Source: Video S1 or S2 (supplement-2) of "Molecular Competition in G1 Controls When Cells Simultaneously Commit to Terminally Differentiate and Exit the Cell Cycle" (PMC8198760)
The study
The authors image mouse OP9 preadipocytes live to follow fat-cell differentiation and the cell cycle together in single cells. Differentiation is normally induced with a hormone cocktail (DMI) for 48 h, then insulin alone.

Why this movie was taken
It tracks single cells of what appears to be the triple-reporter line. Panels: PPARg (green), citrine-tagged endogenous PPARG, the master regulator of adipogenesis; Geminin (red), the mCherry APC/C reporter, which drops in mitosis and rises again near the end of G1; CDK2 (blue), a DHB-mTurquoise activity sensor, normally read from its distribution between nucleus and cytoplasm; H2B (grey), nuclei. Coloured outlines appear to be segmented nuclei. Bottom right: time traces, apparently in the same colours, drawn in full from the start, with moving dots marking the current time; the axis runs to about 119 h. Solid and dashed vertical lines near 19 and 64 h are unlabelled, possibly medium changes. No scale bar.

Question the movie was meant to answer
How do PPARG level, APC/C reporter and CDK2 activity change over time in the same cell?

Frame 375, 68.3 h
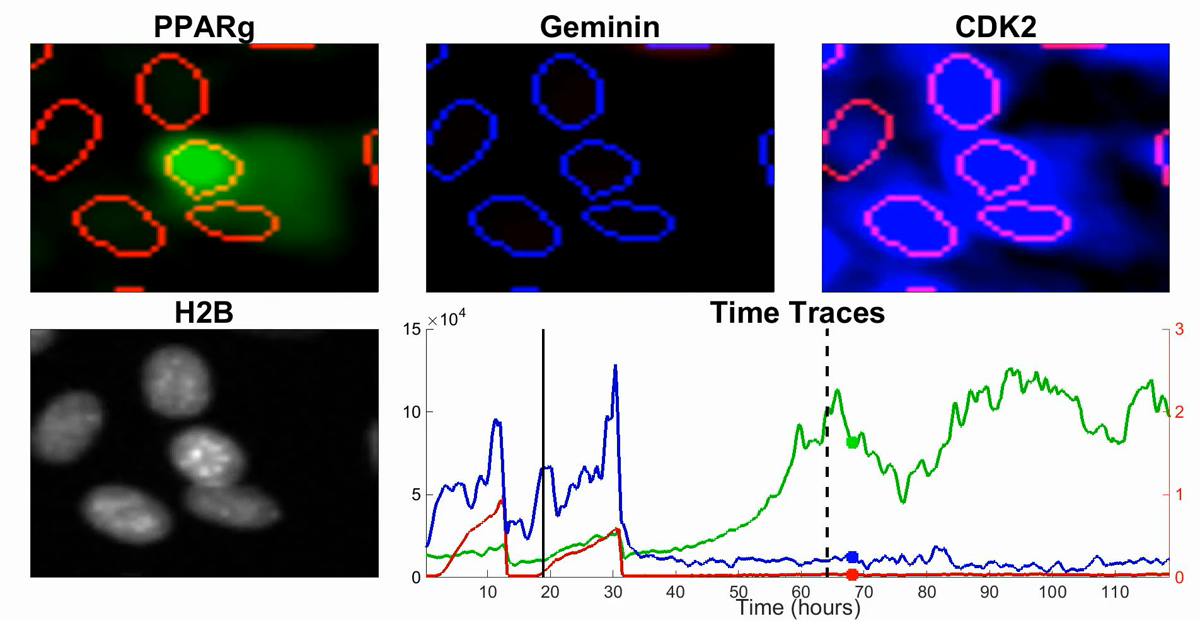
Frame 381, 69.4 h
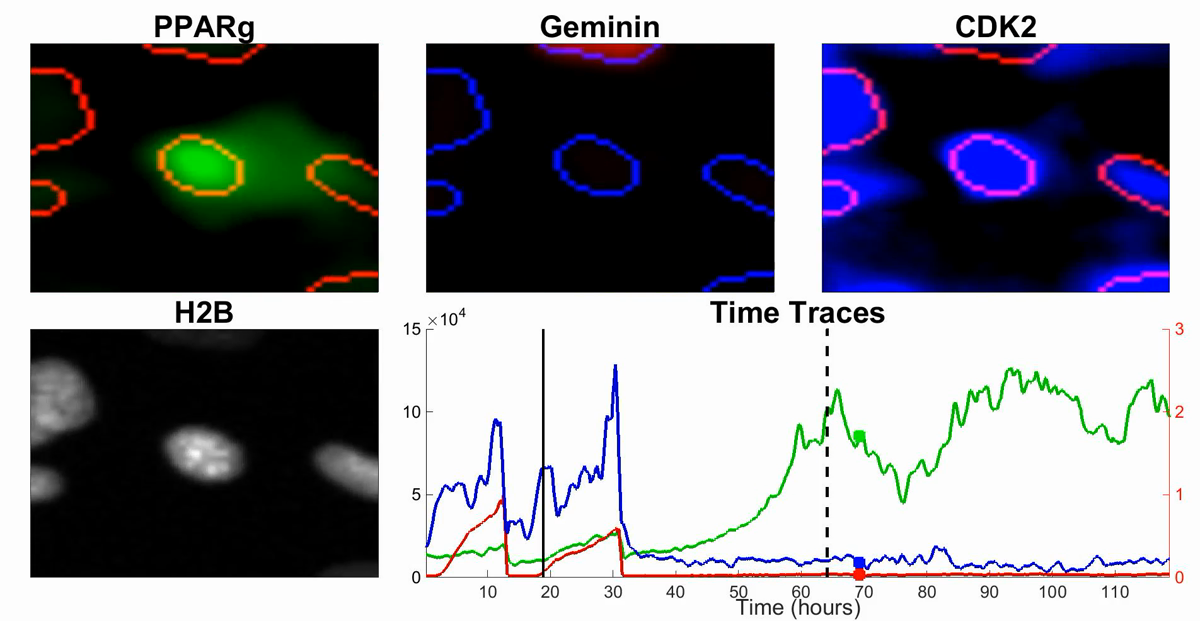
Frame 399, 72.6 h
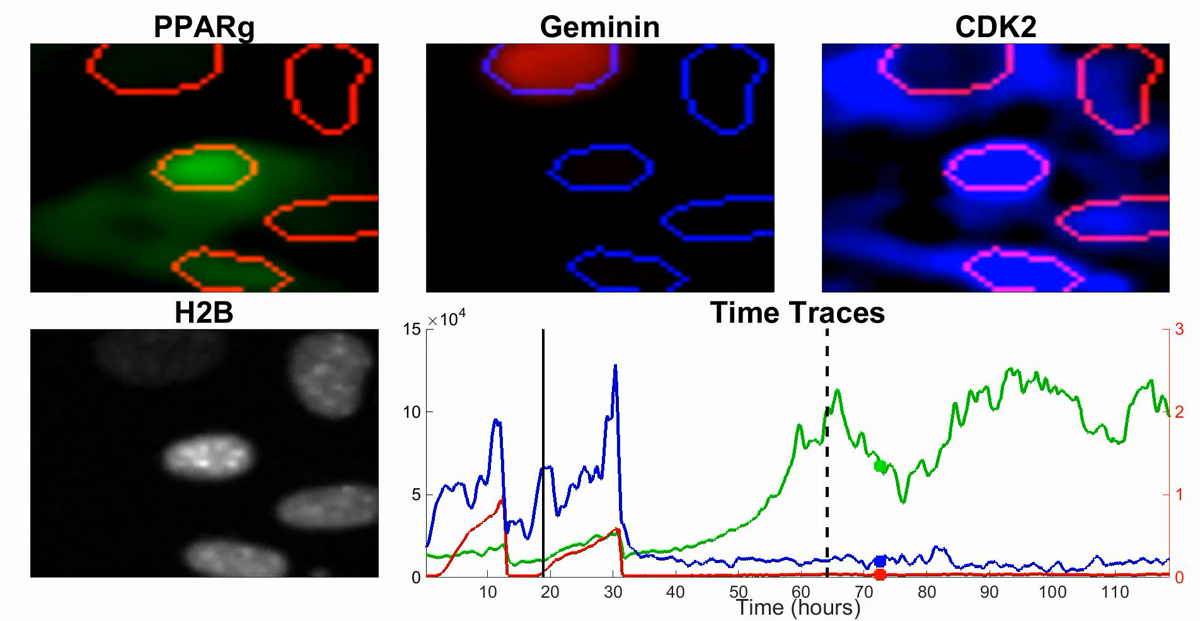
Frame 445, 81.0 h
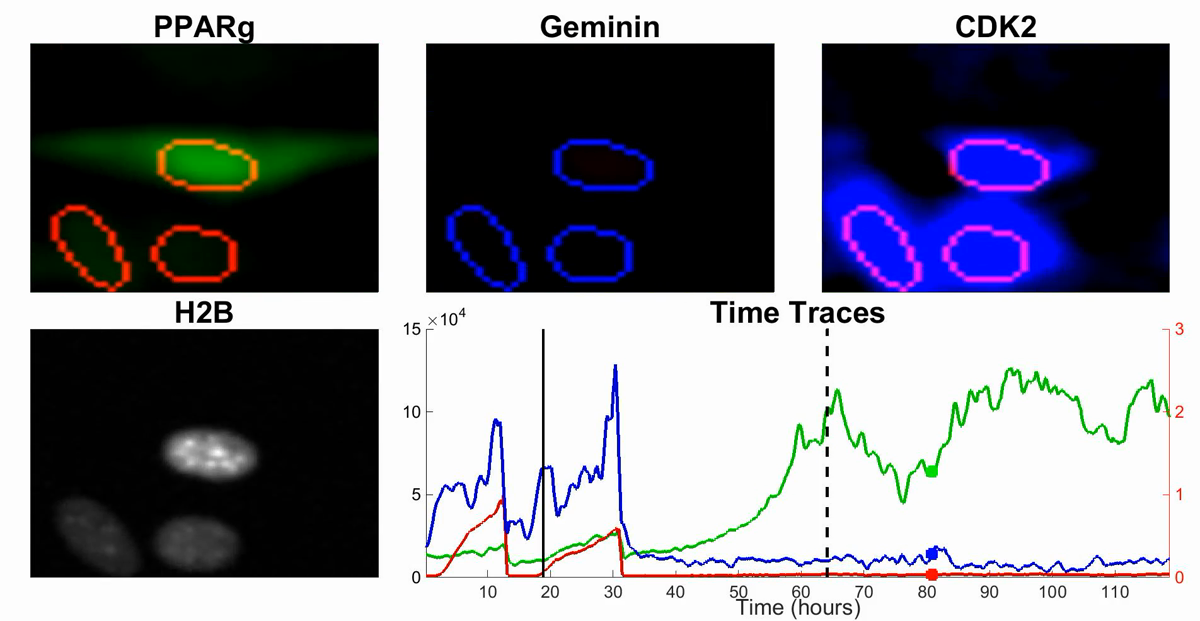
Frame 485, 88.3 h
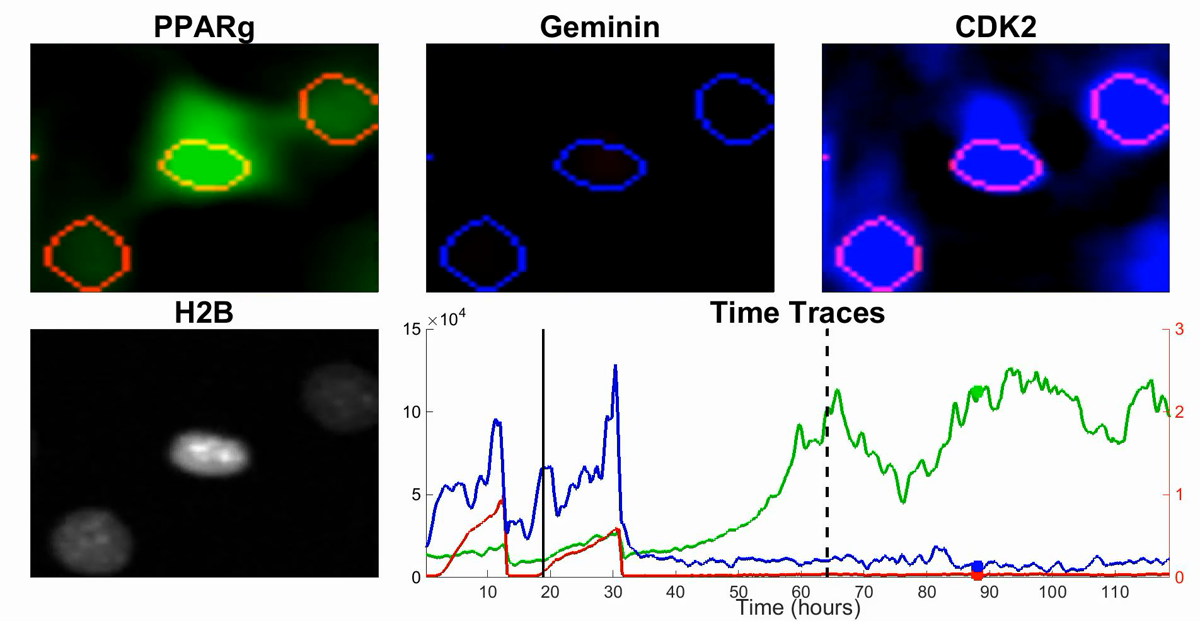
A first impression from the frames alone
PPARG collapses to about 40% of its peak, rebounds above it, then shows a second dip and peak about a day later, all without cell-cycle re-entry. Seen: total nuclear PPARG peaks near 66 h, troughs near 76.5 h, recovers above the first peak by 93–94 h, dips near 110–111 h and peaks again near 116 h. Geminin stays at background and DHB strongly nuclear throughout. Known: PPARG protein turns over quickly, and the notes cite circadian C/EBPa control of PPARG in these cells. Inference: loss of a hormone drive at the dashed line, if it marks DMI removal, could unmask a weaker feedback-held state that later recovers. Alternatively a slow, roughly daily rhythm may ride on a bistable system. The late dip does not coincide with any marked medium change, which favours some intrinsic dynamics. A switch that holds PPARG at a level while letting it swing more than twofold is not the simple latched picture. Three unevenly spaced peaks in one cell cannot establish periodicity.

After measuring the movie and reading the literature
Fat-cell regulator dips after hormone removal, then recovers
In one tracked fat-cell precursor, the PPARG signal falls by about half after the hormones are apparently withdrawn and then rebuilds without division, a dip-and-recovery the paper already plots as averages over many cells, while a smaller second dip ends as the whole green image suddenly brightens and so cannot be read as an internal rhythm.

A preadipocyte that has crossed its differentiation threshold is thought to be locked in by PPARG positive feedback. The reader noticed that PPARG in this one cell still swings more than twofold after the dashed line. Its cause cannot be tested here: there is no cell without withdrawal, no mock medium change, no control citrine and no clock reporter.

What is seen, in 1 of 1 tracked cell: 112,000 at 65.7 h, 46,500 at 76.1 h, 126,000 at 93.2 h, 81,700 at 110.8 h, 118,000 at 115.7 h. It looks like one cell throughout, with Geminin at background.

The size needs tempering. The panel is clipped at each peak, though the unclipped cytoplasm follows the same course. The nucleus is compact at peaks and spread in the trough, and area regression shrinks the trough to 0.74. Subtracting overlying cytoplasm leaves 0.54 for the first trough and 0.80 for the second. Relative to the level just before the line, the trough is 0.57. A fall of about half remains.

The first dip is ordinary for this system. In the one other movie PPARG falls about 30% in five hours after the line, before mitosis, though that cell is still cycling. Figure 4A plots the same sequence as averages: fall at DMI removal, trough near 54 h, overshoot near 75 h, slow decline, with no cell-cycle response in high groups. Figures 2D, 4C-D, S3A, S3D and S3E agree. A later paper from the laboratory gives the explanation: stimulus loss, then recovery by positive feedback (PMC9721491). This cell is deeper and later than the averages. Figures 3 and 5-7 were not opened.

The second dip is less secure. The reader argued that it matches no marked medium change. Yet between 111.7 and 112.1 h the green field brightens: remote background 4.5 to 15.1, cytoplasmic ring 62 to 106. This is 48 h after the dashed line, and Methods says medium was changed at least every 48 h. A medium change is inferred only: other channels do not step with it, similar green steps occur near 96 and 100 h, and the dashed line has no clear green step of its own. Bright neighbours or focus could also explain it. Either way, the late rebound cannot be taken as intrinsic. The fall from 100 to 111 h precedes the step and stays unexplained, though the top population group also declines late.

A daily rhythm is not excluded, since circadian PPARG synthesis is published in these cells (PMC9388110), but peaks 27.5 and 22.5 h apart and troughs 34.7 h apart in one cell do not establish one. The observation stands; its first half is known, its second too weak to build on.

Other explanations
1. Circadian C/EBPa-type rhythm on a latched switch, ~10-15%. For: peaks 27.5 and 22.5 h apart; circadian PPARG synthesis is published in OP9 cells. Against: trough spacing 34.7 h; autocorrelation's later maximum only 0.29, at 33 h; only two peaks pass a prominence cut. Untested: no clock reporter. Not excluded.
2. Geometry or focus artefact as sole cause, ~10%. For: compact nucleus and rounded cell at peaks, flat spread cell in the trough, area correlation -0.49, area regression shrinks the trough to 0.74. Against: swing survives overlay subtraction (0.54), H2B is sharper in the trough. Probably contributes. No usable intensity reference: the H2B panel is display-scaled.
3. Intrinsic non-circadian feedback overshoot or oscillation, ~15% for the second dip. For: overshoot in the top population bin; the 100-111 h fall precedes the brightening. Against: the second rebound begins at a field-wide step.
4. Tracking swap, ~2%. Against: one bright nucleus with unchanged texture.
5. Bleaching, <2%. Against: signal recovers above the first peak.

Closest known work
PMC8198760 (source, opened): same dip and rebound at DMI removal without cell-cycle re-entry in PPARG-high groups, as averages; shallower and earlier than here.
PMC9721491 (opened at passages): nearest paper outside the source, same lab and line; states that the observed PPARG drop is due to loss of the input stimulus before levels rise again through positive feedback. Same phenomenon and explanation for the first dip; no second dip in the passages read.
PMC9388110 (opened at passages): circadian PPARG and C/EBPa synthesis rate during rosiglitazone differentiation, from averaged slopes; says PPARG stays high and never drops back after commitment. Differs: concerns commitment timing, not swings after DMI withdrawal.
Left as new: only a second dip of about a third in 1 of 1 cell, cause untested. Other search hits not opened; none by title or opening reports post-commitment PPARG swings in single cells. The 2018 Bahrami-Nejad paper was searched for but not found.

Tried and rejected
Neighbour nuclei as an internal control: 1-18 measurements per 4 h bin, different cells, far dimmer; uninformative. H2B intensity as a focus control: rejected because the panel appears rescaled to its brightest nucleus (46-50 h drop). Random-walk surrogates for peak number: the real trace has only two peaks at the chosen prominence, so the test neither supports nor excludes rhythm. Sister daughters in movie 2: detrended correlation 0.42, fluctuations 6-7% of the mean against 18% here; one pair, smaller swings than this cell, not decisive. Apparent half-life of the fall, 11.7 h, is a fit to one noisy trace, not a protein half-life. Exact duplicate frames: none among kept frames. A matching field step at the dashed line: green background did not step clearly there (rank 45) and the CDK2 background rise is not unique (rank 6), so medium change was not shown to brighten the green field at the one marked event.

